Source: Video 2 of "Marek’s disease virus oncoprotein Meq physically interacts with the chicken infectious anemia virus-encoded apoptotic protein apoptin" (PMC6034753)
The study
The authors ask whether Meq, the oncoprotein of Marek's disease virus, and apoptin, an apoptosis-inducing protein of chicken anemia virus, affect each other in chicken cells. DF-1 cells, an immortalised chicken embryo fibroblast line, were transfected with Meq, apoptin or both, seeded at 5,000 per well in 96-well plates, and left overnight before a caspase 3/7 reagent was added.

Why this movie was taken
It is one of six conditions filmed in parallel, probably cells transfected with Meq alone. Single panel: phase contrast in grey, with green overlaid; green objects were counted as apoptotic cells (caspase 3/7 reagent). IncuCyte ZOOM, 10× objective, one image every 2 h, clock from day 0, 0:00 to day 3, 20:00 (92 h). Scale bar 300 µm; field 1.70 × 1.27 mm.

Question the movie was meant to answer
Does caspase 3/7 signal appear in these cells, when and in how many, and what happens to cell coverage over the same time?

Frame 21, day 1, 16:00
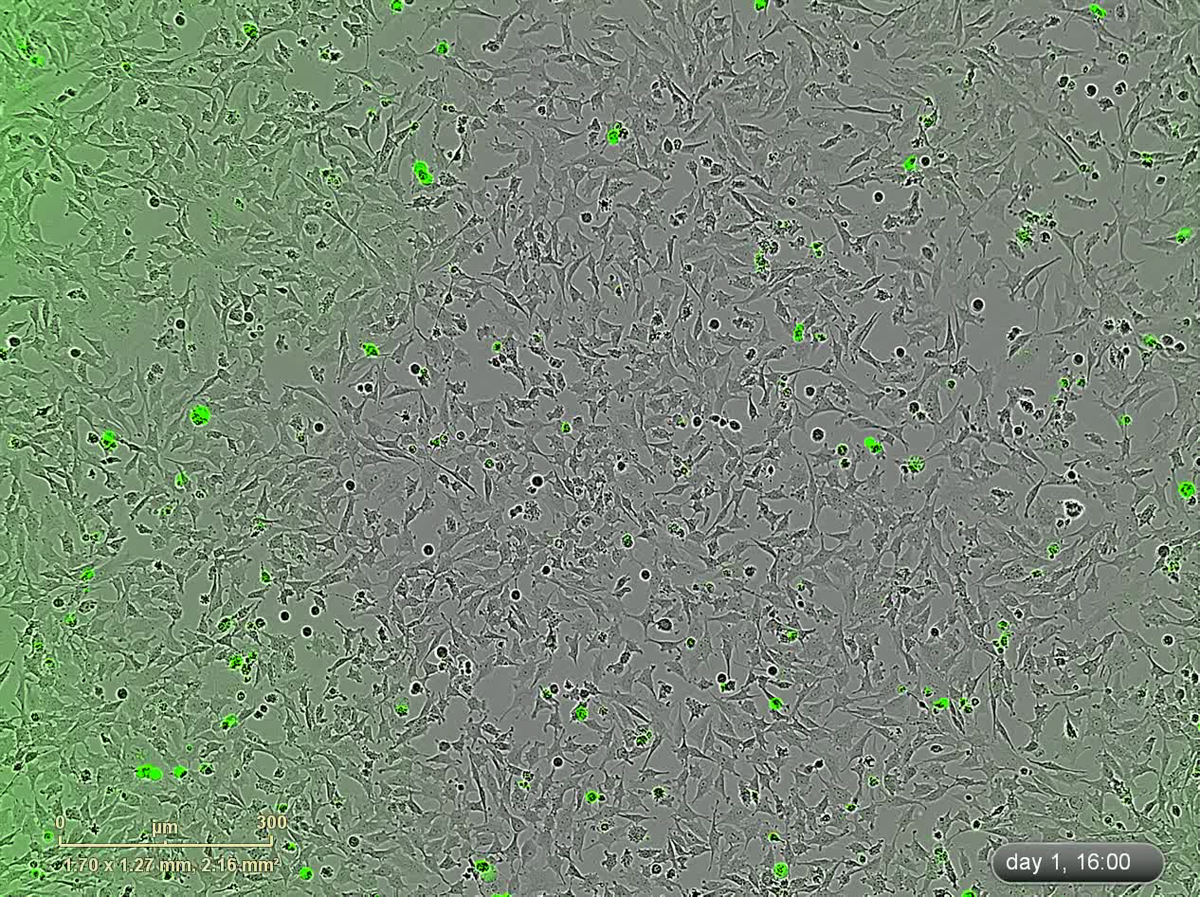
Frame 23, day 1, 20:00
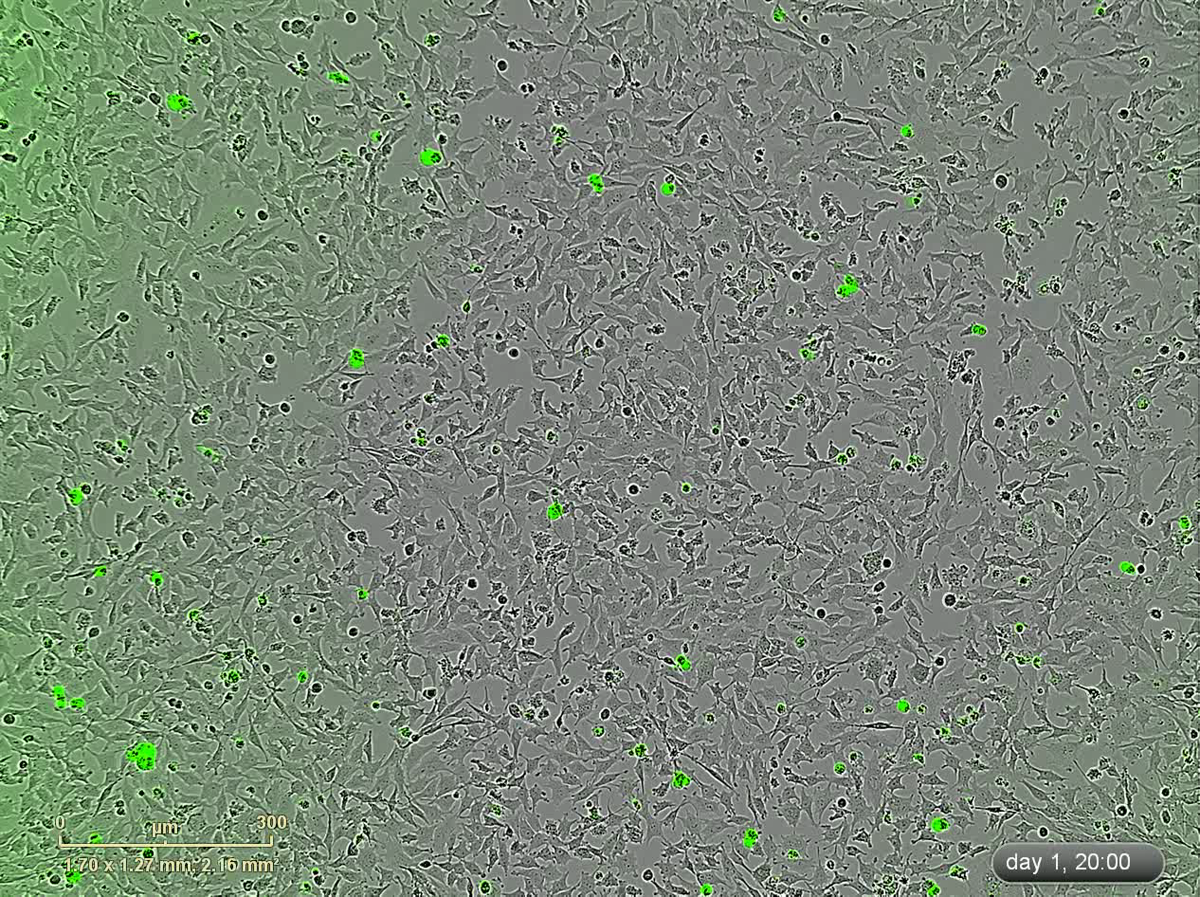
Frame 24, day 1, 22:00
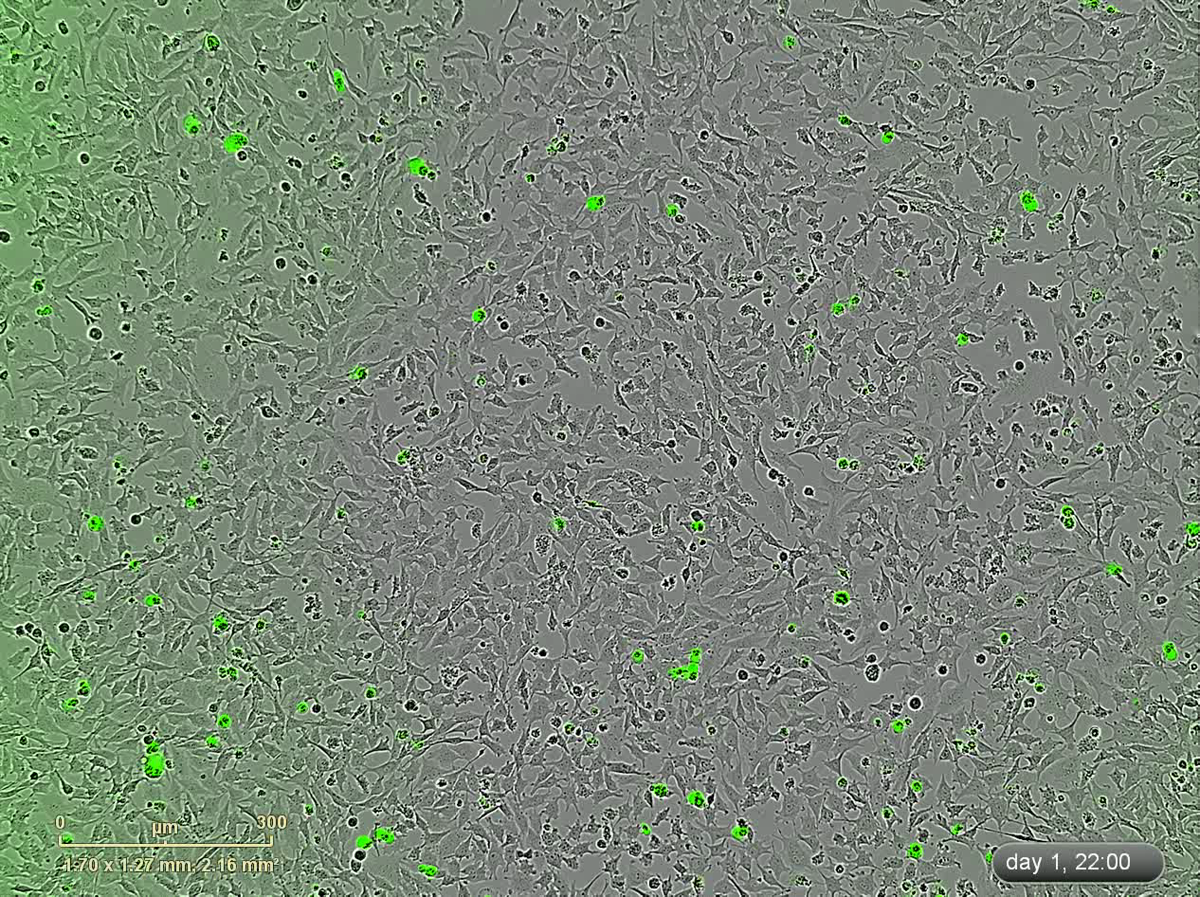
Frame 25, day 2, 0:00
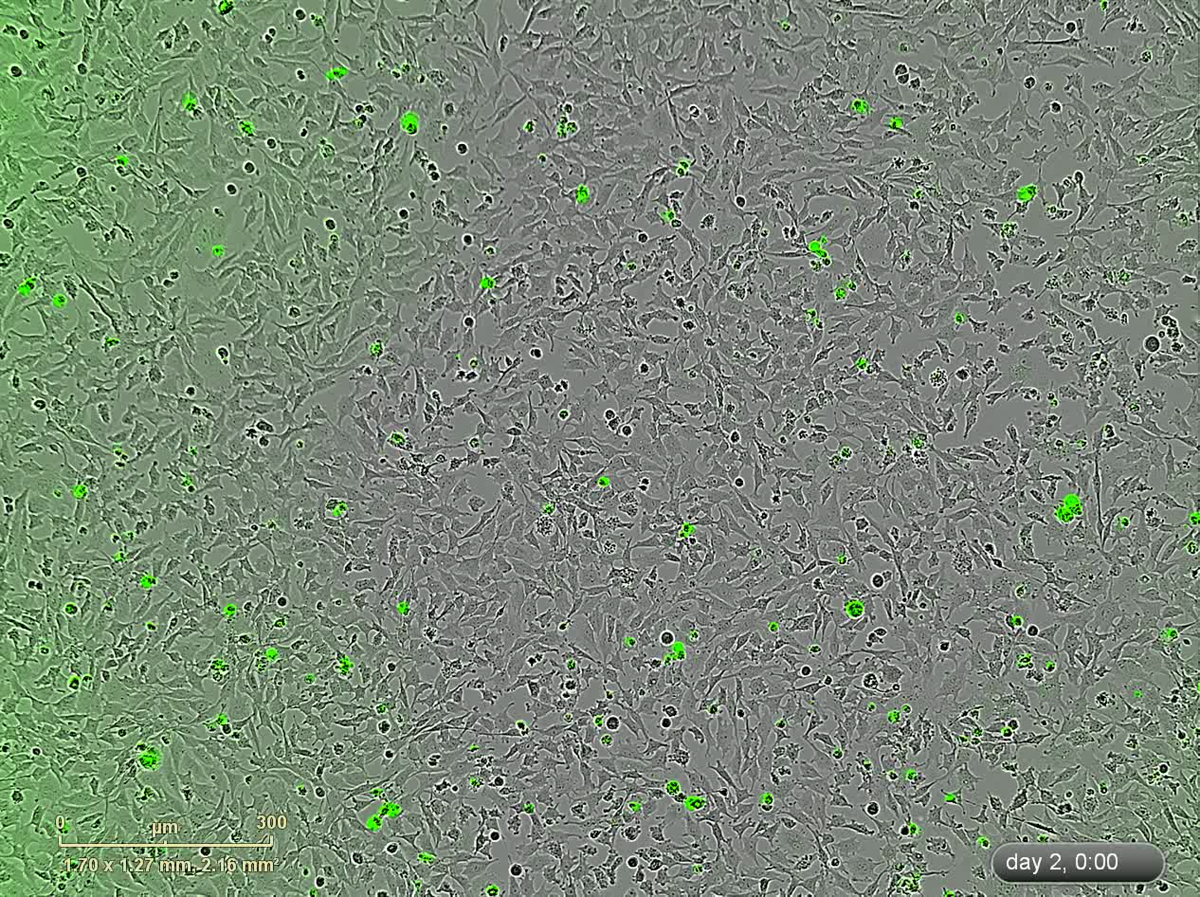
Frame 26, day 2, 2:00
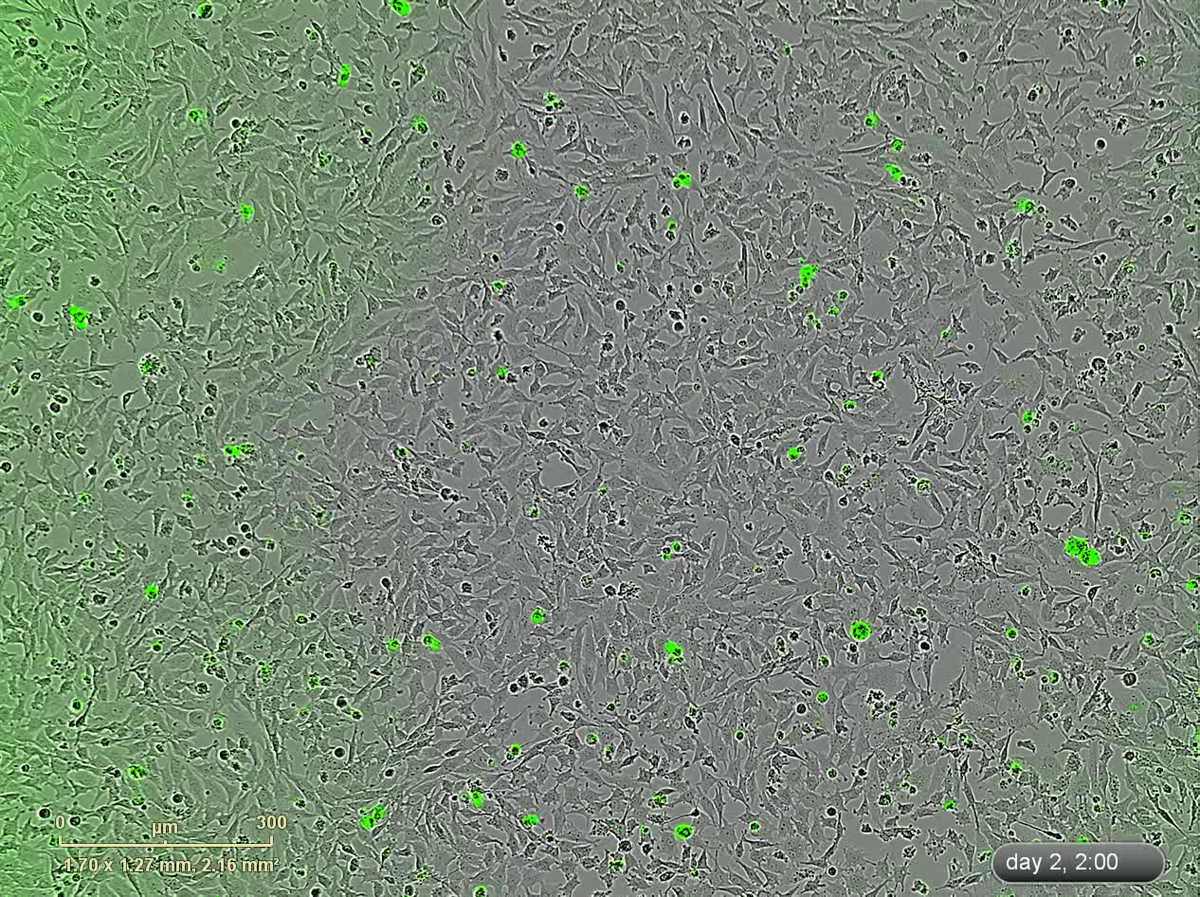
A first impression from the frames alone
A broad, nearly stationary flat cell carries granular signal for about two days. A faint granular patch is seen in this area on day 1 and lies on the same broad cell from about day 2, 0:00 to the end. A compact bright positive lies on it at day 2, 0:00; in the next images there are small dark bodies and scattered granules, and the cell neither rounds nor blebs. This order fits a fibroblast engulfing an apoptotic neighbour and keeping dye-bound DNA in phagosomes. Dye uptake or sublethal caspase activity also remain possible. The identity of the early faint patch with the later cell is uncertain.

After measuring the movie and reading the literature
One flat cell carries dying-cell dye for days
One broad, flat chicken fibroblast in this movie carried a spread-out green cell-death label for about 40 hours without visibly dying, possibly because it swallowed pieces of dying neighbours, although the swallowing itself could not be seen.

What cannot be tested comes first. The file has no depth, no lysosome label, 2 h gaps and block-compressed colour, so whether the flat cell engulfed anything cannot be shown here.

What is seen is one cell. A broad, smooth fibroblast in the upper left carries a green patch in all 20 frames from 54 to 92 h, and probably from 48 h. Box-averaged green is near background at 24-32 h, peaks with a bright corpse at 36 h and a second at 48 h, and is 7-11 units from 58 to 92 h, while a flat granular neighbour about 100 um away stays below 2. An unbiased persistence map picks out the same site, and it alone in this movie passes the stricter threshold. The signal is compact at the second corpse and dispersed afterwards.

Several measurements weaken the engulfment story. The first corpse left almost nothing: summed green fell by more than 90% in 10 h. The patch moved 50 um in the 2 h after the second corpse, so descent of the lasting patch from that corpse is insecure. From 54 to 92 h the sum rose, from 7022 to 11366, where retention of a single meal predicts a level or falling signal. Further uptake would explain this, but so would slow labelling of the cell's own nucleus, and the late patch is about nucleus-sized. Bright particles also lie over the cell at several times.

The first reader's early patch at frame 16 is a different cell about 110 um away, and 'nearly stationary' is true only from 54 h.

Elsewhere, 2 of 5 movies, listed as apoptin and transfection control, have one likely counterpart each, viewed in sampled frames and below the stricter threshold. A third has clumps, a fourth has none, and the negative control has none. Of 8 persistent sites viewed in movies with signal, the main cell included, 3 were flat cells and 5 were clumps or rounded positives. It is therefore rare, and not a Meq effect on this evidence.

I put uptake at about 55%, adhering fragments at 20% and the cell's own nucleus at 15%. The source paper counts green objects and does not mention engulfment; Figure 4 and the supplement do not show it. Human fibroblasts engulfing apoptotic cells are already documented, as is uptake by mouse fibroblasts. What is left is a possible DF-1 example and a duration, from one cell. Confocal sections with a lysosome label would decide.

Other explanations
1) Fragments stuck on or above the cell, 20%: for, haloed dark bodies lie on it at 50-68 h and further bright particles at 66 and 76-78 h; against, the remaining signal is dispersed and stays with the cell. 2) Sublethal caspase activity or other labelling of the cell's own nucleus, 15%: for, green rises from 54 to 92 h and the block at 80-82 h, about 25 x 35 um, is nucleus-sized; against, first rise coincides with corpses. 3) Different cells before and after frames 26-27, 5% for the lasting patch itself being a chain of cells, but substantial for the link to earlier corpses: 50 um jump. 4) Passive dye or autofluorescence, 3%: against, flat neighbour near zero, though that is one cell, and the negative control only addresses autofluorescence if it had no reagent. 5) Codec or display artefact, 2%: against, lasting at one registered site; the frame 9 display jump comes earlier.

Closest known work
Nearest: PMC3344932 (passages read), human primary fibroblasts engulf added apoptotic carcinoma cells with actin cups; same proposed process, shown with confocal imaging; different species, added corpses, no caspase reagent. PMC7461560 (passages read), dermal fibroblasts internalise apoptotic melanocytes in co-culture; time-lapse of melanosome clusters. PMC2360754 (passages read), mouse embryonic fibroblasts take up apoptotic bodies and donor DNA. PMC5712531 (passages read), review: fibroblast efferocytosis known for half a century. PMC11390485 (passages read), hair-follicle stem cells clear neighbouring corpses. Left as new: only a possible DF-1 example and about 40 h of caspase-reagent label on one flat cell; no such case was found in the searches.

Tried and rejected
Local registration failed; full-frame registration used. A first persistence script gave no output, rewritten. Rejected: linking the frame-16 patch to this cell; resolving granules in green; Meq specificity, since a likely counterpart is in s005, listed as transfection control; my earlier claim of material kept from two neighbours, because signal from the first fell by over 90% in 10 h.

